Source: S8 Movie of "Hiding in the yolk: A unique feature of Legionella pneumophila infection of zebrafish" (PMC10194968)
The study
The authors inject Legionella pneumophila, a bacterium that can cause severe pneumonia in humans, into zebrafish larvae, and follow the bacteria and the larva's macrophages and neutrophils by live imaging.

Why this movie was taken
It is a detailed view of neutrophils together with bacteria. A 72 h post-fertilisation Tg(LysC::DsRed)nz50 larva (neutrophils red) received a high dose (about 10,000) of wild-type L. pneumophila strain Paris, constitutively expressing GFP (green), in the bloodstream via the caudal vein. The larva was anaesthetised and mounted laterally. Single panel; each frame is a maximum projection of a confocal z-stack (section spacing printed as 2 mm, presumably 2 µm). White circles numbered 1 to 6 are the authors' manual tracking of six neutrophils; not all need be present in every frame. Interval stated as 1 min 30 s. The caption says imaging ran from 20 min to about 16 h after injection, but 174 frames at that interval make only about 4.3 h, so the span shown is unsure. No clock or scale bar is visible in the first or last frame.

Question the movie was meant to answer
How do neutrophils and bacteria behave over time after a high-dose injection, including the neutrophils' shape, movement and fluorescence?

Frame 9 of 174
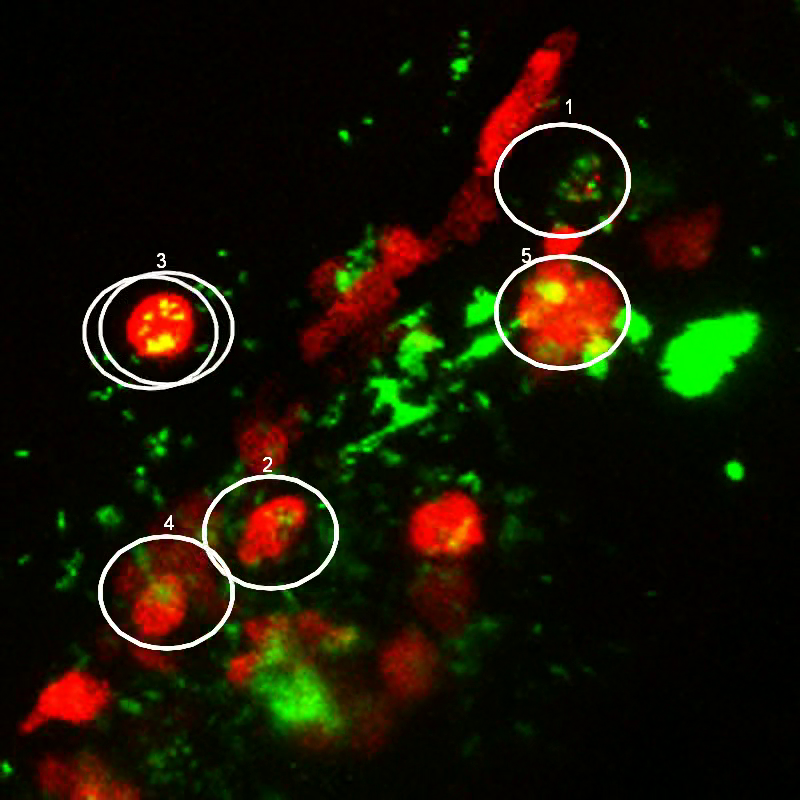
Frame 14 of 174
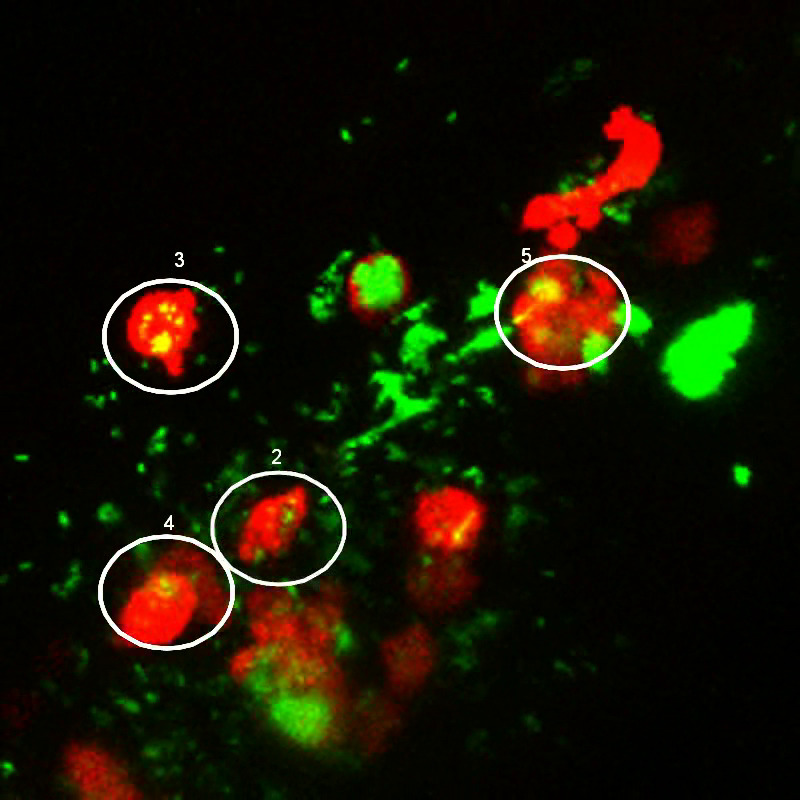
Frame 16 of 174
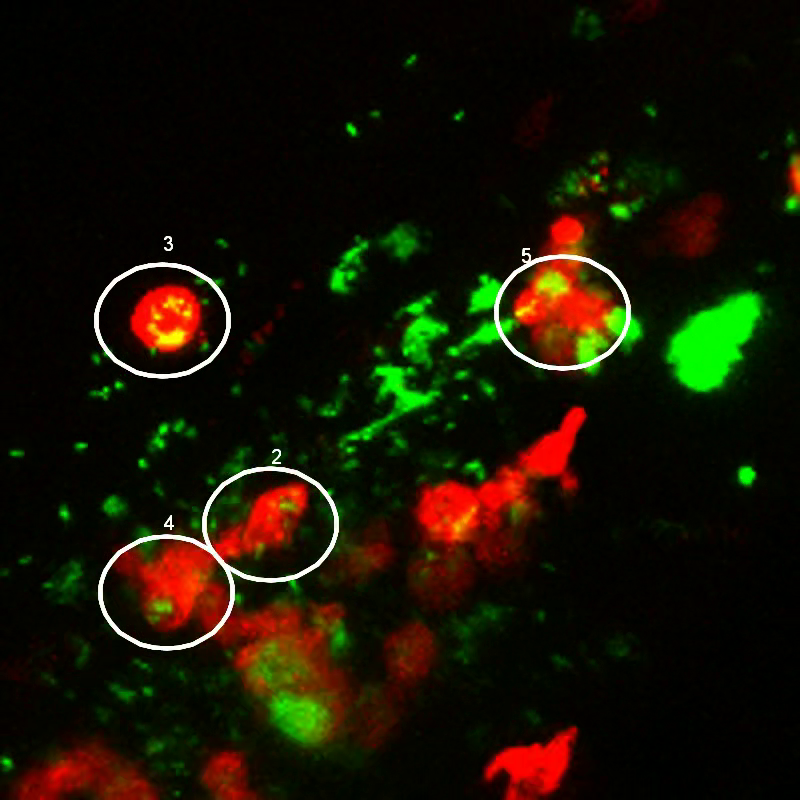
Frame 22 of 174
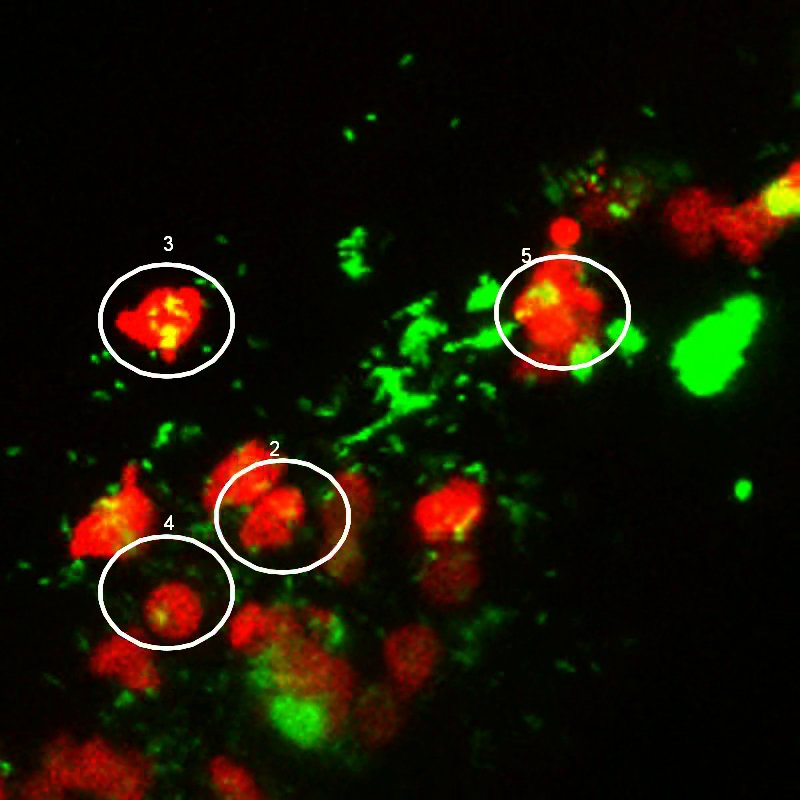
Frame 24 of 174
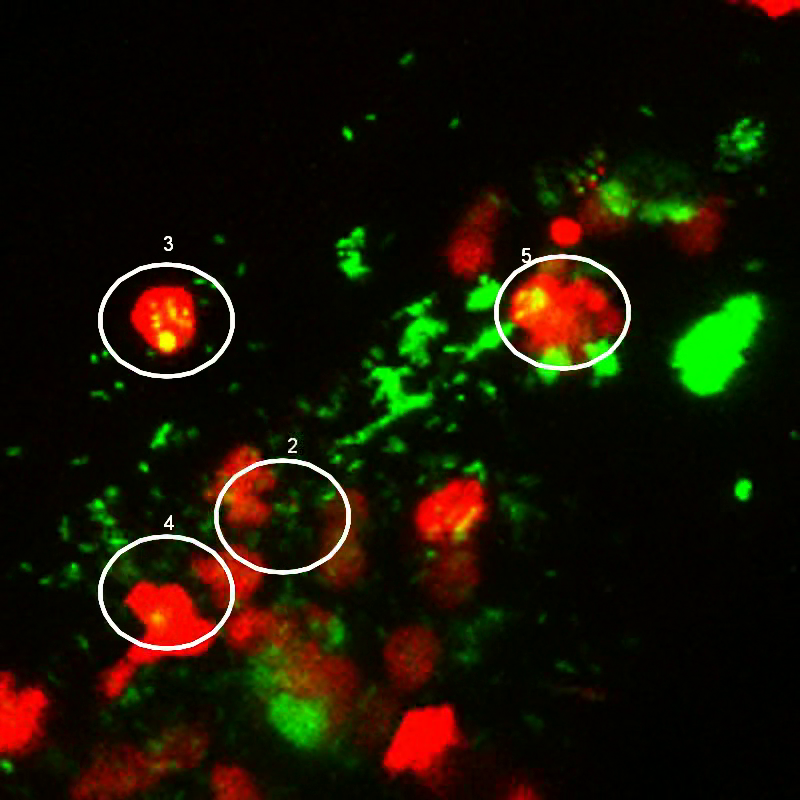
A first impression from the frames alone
Bacteria and DsRed specks stay locked in a cell-sized cluster for hours after the neutrophil bursts. Seen: when cytosolic DsRed disappears (neutrophil 1 by frame 9, neutrophil 3 by 33), GFP spots and a few discrete DsRed specks remain in the former cell outline and are still there at frame 174, despite later neutrophil visits. Known: soluble protein escapes through a ruptured membrane. Inference: some DsRed was in a compartment or insoluble form that survived, and the bacteria are held by phagosome membranes, a detergent-like cell ghost, chromatin or surrounding tissue. Long-lived uncleared remains imply failed efferocytosis or hidden debris.

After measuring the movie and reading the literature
Some dead neutrophils leave lasting bacteria-filled remains
In one infected zebrafish larva, two of six tracked neutrophils that abruptly lost their red dye left a cell-sized cluster of bacteria with tiny red specks that stayed in place for hours, while other neutrophils passed close by.

No membrane, vacuole, DNA, macrophage or viability marker and no second larva is available, so cause and mechanism are untested. One test went against part of the story: I could not show that bacteria stop moving because the cell lyses.

What is seen: all six tracked neutrophils lose their DsRed quickly while green at the site is nearly unchanged. Cells 1 and 3 go from about 245 to about 32 in one frame; cell 6 takes about four. Focus or bleaching would not spare the green of heavily loaded cells.

The remains differ. Three of six (1, 3, 6) leave a lasting bacterial cluster; cells 2, 4 and 5 do not. Two of six (1, 3) also keep discrete red specks. These are not bleed-through: red peaks at 118-165 in cluster 3 but only 17 in a saturated bacterial aggregate without a neutrophil, and cluster 1's brightest speck has almost no green. Red was saturated before death, so the specks' origin is unknown.

Cluster 3 keeps its form to the last frame (correlation 0.83). At matched six-frame gaps its pattern is steadier after the loss (0.59 to about 0.94), but free bacteria beside it change likewise (0.64 to 0.94), and cells 4 and 6 were still beforehand. 'Locked' therefore means stationary, not necessarily held by the corpse.

S7's high-dose panel is the same larva, not a repeat. Both speck-bearing remnants stay recognisable to about 8.6-9 h on its clock, cluster 3 fading at the end. That clock implies 45 s per S8 frame; the caption says 90 s, and Fig 5C's times suit the latter, so 1.8 or 3.5 h of S8 follow neutrophil 3's loss. Neutrophils pass very near cluster 3 without removing it. Failed efferocytosis is not shown: macrophages are unlabelled and free bacteria are also left.

The best reading is permeabilising death: soluble DsRed leaks, particulate contents stay. The nearest opened paper shows pyroptotic cells in culture losing soluble proteins but retaining organelles (PMC10611922). Pyroptosis itself is not tested here. In zebrafish Shigella infection neutrophils scavenge debris.

The source paper already reports loss of red with GFP still visible and shows it in Fig 5C; Fig 4 shows macrophages only. I found no mention of the specks, the counts or the long preservation. What is left as new is modest: two of six cells in one larva.

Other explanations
(1) Surrounding tissue alone holds the bacteria. For: free bacteria beside cluster 3 are equally fixed after frame 33 (0.94 v 0.94); the paper describes bacteria trapped in mesenchyme. Against: cell-sized packing together with DsRed specks. About 25% as sole cause.
(2) Bacteria and specks lie inside an unlabelled living cell, such as a macrophage. For: macrophages are invisible here. Against: cluster 3 is exposed in one frame and keeps its shape for hours. About 8% for cluster 3, more for cluster 1, which has other dim red cells beside it.
(3) Bleed-through, compression or autofluorescence. Against: saturated green aggregate gives red 17. Under 3% for bright specks; the faint diffuse red in cluster 3 may be compression.
(4) Focus change or bleaching as the cause of red loss. Against: green nearly unchanged in 6 of 6. Under 3% for cells 1 and 3; weaker exclusion for cells 2, 4 and 5, which held few bacteria.
(5) Chromatin (NET) holds the bacteria. No DNA marker; compact shape. About 10%, possible as a component.

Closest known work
Nearest opened: PMC10611922 (passages): pyroptotic cells lose soluble proteins but retain organelles. Same principle; differs in having no bacteria in the passages read and not being in vivo.
PMC10194968 (source, opened): same cells, persistent GFP already stated; lacks the specks, the counts and the duration.
PMC3764221 (opened, passages): Shigella in zebrafish; an infected macrophage loses red label, and neutrophils scavenge debris and released bacteria. Differs: here two remnants stayed.
PMC12830592 (opened, passages): Salmonella drives Nlrp3-dependent zebrafish neutrophil death; no lasting remnant in passages read.
PMC5030797 (could not be opened; title in a reference list): pore-induced traps capture bacteria and lead to efferocytosis. Known by title only.
Left as new: hours-long, speck-bearing remnants of 2 of 6 Legionella-loaded neutrophils in one larva.

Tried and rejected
Lysis-specific arrest of bacteria: claimed from unequal time gaps, dropped after matched-gap controls. Fixed-template tracking of cluster 1 jumped; replaced by drift-corrected crops. S7 tracker slipped off cluster 3 after about kept frame 180; direct views show it still there, so the tracker's loss and visit list were discarded. Red control on the large aggregate contaminated by neutrophils; redone excluding them. First S8-S7 alignments used too narrow a range or weak signal; one returned nothing. Cluster-1 speck list for frame 9 contaminated by circle graphics. Second half of a check ran out of memory; rerun as a check, which stopped before its last control patch and picture.

